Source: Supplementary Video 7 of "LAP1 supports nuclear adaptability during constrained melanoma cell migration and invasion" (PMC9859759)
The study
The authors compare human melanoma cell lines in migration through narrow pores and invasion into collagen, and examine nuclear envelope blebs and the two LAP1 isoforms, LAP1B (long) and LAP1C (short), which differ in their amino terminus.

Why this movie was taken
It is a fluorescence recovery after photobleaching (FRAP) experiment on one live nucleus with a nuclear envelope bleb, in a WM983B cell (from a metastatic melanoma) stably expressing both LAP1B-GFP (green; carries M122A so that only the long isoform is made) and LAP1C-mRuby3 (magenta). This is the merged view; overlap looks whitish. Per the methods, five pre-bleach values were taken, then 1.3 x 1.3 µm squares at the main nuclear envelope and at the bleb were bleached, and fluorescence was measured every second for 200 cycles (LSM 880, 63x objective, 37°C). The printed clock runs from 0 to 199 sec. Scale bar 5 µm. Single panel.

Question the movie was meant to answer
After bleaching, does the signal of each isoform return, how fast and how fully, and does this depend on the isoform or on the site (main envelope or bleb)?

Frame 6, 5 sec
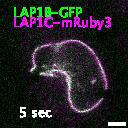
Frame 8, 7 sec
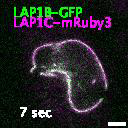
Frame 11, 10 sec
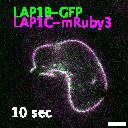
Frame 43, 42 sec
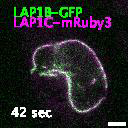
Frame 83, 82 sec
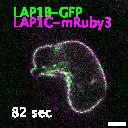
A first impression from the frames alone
The two LAP1 isoforms unmix within one continuous piece of bleb membrane: LAP1C drains from the unbleached wall while LAP1B stays. Seen: right after the bleach the wall stub carries both isoforms. By about frame 40-43 it is dominated by LAP1B, while LAP1C appears in the adjoining bleached membrane. My notes put the wall's LAP1C loss at about 40% by 42 sec, against about 10% on the intact rim. Inference: the stub acts as an unplanned loss-of-fluorescence test. It shows mobility by LAP1C leaving as well as arriving, so fluorophore recovery cannot explain it. The loss levels off by about 107 sec, so the bleb may be a small shared pool whose neck or supply limits later recovery. A recovery curve normalised only to the distant rim would then underestimate LAP1C mobility in the bleb.

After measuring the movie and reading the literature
LAP1C, not LAP1B, fades from bleb's unbleached wall
In the one nucleus shown, after the tip of a nuclear bleb was bleached, the neighbouring unbleached wall lost signal from the mobile protein form LAP1C faster than the rest of the nuclear rim while the anchored form LAP1B stayed, as diffusion of LAP1C into the bleached patch would predict.

What is missing comes first. There is one nucleus, and no movie with an unbleached bleb or swapped tags, so the cause is inferred. The control inside the movie, the membrane beside the second bleached spot, gave only weak support.

LAP1C is the short LAP1 isoform and lacks part of the lamina-binding tail that anchors LAP1B. When the bleb tip is bleached, a short bright wall is left at its base. The first reader noticed that this wall turns green, and it does. By about 42 s it has lost 23-24% of its post-bleach LAP1C while the intact rim has lost 7-9%; relative to rim it is at 0.73-0.75 by about 107 s. None of 124 rim windows (about 25 independent) is as low at any of three times in either export. LAP1B in the same pixels is steady, and the isoform ratio, which cancels shared focus and shape changes, is below every rim window in 6 of 6 comparisons. The reader's 40% includes the bleach pulse itself.

Two-way exchange with the bleached bleb is the simplest cause, and photorecovery cannot produce a loss next door. The bleb's other side shows it as well by about 107 s. Unmixing is too strong a word: bright molecules may simply be replaced by bleached ones. Nor does it continue; the wall levels off and then regains some signal relative to rim.

The main envelope is less clear. Its left flank loses LAP1C in 5 of 6 comparisons and its right in 1 of 6, but the isoform-specific ratio stands out in only 1 of 12, partly because the bleached gap slides and LAP1B dips on the right. I therefore no longer claim that the main site shows the bleb to be ordinary.

Simple diffusion gives similar LAP1C coefficients at both sites (0.015-0.017 and 0.012-0.020 um2/s), but predicts a shallower wall minimum than seen. A neck barrier adds nothing in the merge and something in the more compressed magenta movie. A shared pool behind a neck is thus not shown and not excluded, about 12%. The claim that rim normalisation hides LAP1C mobility depends on it. The authors' extrapolated half-times, though very noisy, are alike at both sites.

The paper already plots the isoform difference in 26 cells and shows this nucleus, and earlier work found the same order with one tag. What is left is the loss side of that recovery in one bleb wall: real, expected, of small interest.

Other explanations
1. Bleb as a pool limited by its neck (can coexist with diffusion), ~15%. Against: barriers give no gain in the merge (rms 0.0681-0.0685 vs 0.0685), D is alike at both sites, and a stub-to-bleb gradient persists (0.74 vs 0.47, merge). For: in Video 9 a barrier at arc 24 improves rms 0.0718 to 0.0631, more than the 0.0699 to 0.0670 from control 'barriers' at the main site; the stub undershoots the model; and main flanks do not match the stub.

2. Acquisition bleaching alone, <3%. The rim dims 26-31%, but 0 of 124 rim windows match the stub.

3. Photorecovery as cause of the stub loss, <2%: it adds signal and cannot take it from a neighbour. Some mRuby3 recovery inside the bleached bleb is not excluded.

4. Drift, focus or bleb movement, ~4%. Stub LAP1B is steady and the green bleb gap stays within 0.8 px (12.4 to 13.0); the main gap slides 150.3 to 152.7, which does disturb the main flanks.

5. Tag rather than isoform, ~5%. No swapped tags here; with both isoforms on GFP the mobility order was the same in HeLa cells.

6. Display or compression, ~5% for the direction, more for the amount. Both exports agree on direction.

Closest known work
PMC9859759 (source, opened): same nucleus, same mobility order by recovery; does not measure flanking loss.

PMC7773337 (eLife 2020, opened in passages), nearest independent paper: LAP1B-GFP highly immobile, LAP1C-GFP more mobile by FRAP, same tag on both; no bleb, no flank loss. It cites Zuleger et al. 2011 for low LAP1B mobility (not opened).

PMC5780497 (abstract only): modelling of fluorescence loss, on soluble GFP.

Left as new: only the loss side, measured in one unbleached bleb wall, n=1. Searches for exchange of inner-membrane proteins across a bleb neck found no direct match, in openly licensed titles and abstracts only.

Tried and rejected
- Global magenta fading as the whole cause: rejected (0 of 124 rim windows).
- My own first claim that the main-envelope flanks prove the effect is not special to the bleb: withdrawn. Isoform ratio below all rim windows in 1 of 12 flank comparisons.
- Well-mixed bleb pool: not seen, gradient persists.
- Neck barrier: no gain in merge, some in Video 9; unresolved.
- '40% vs 10%' after the bleach: corrected to 23-24% vs 7-9%.
- LAP1B fall at the right main flank (0.76-0.77 at end with a fixed window, 0.86-0.88 gap-tracked): partly a sliding gap, not read as mobility.
- Continuous unmixing to frame 200: the stub/rim value rises again late, in merge to 0.86.

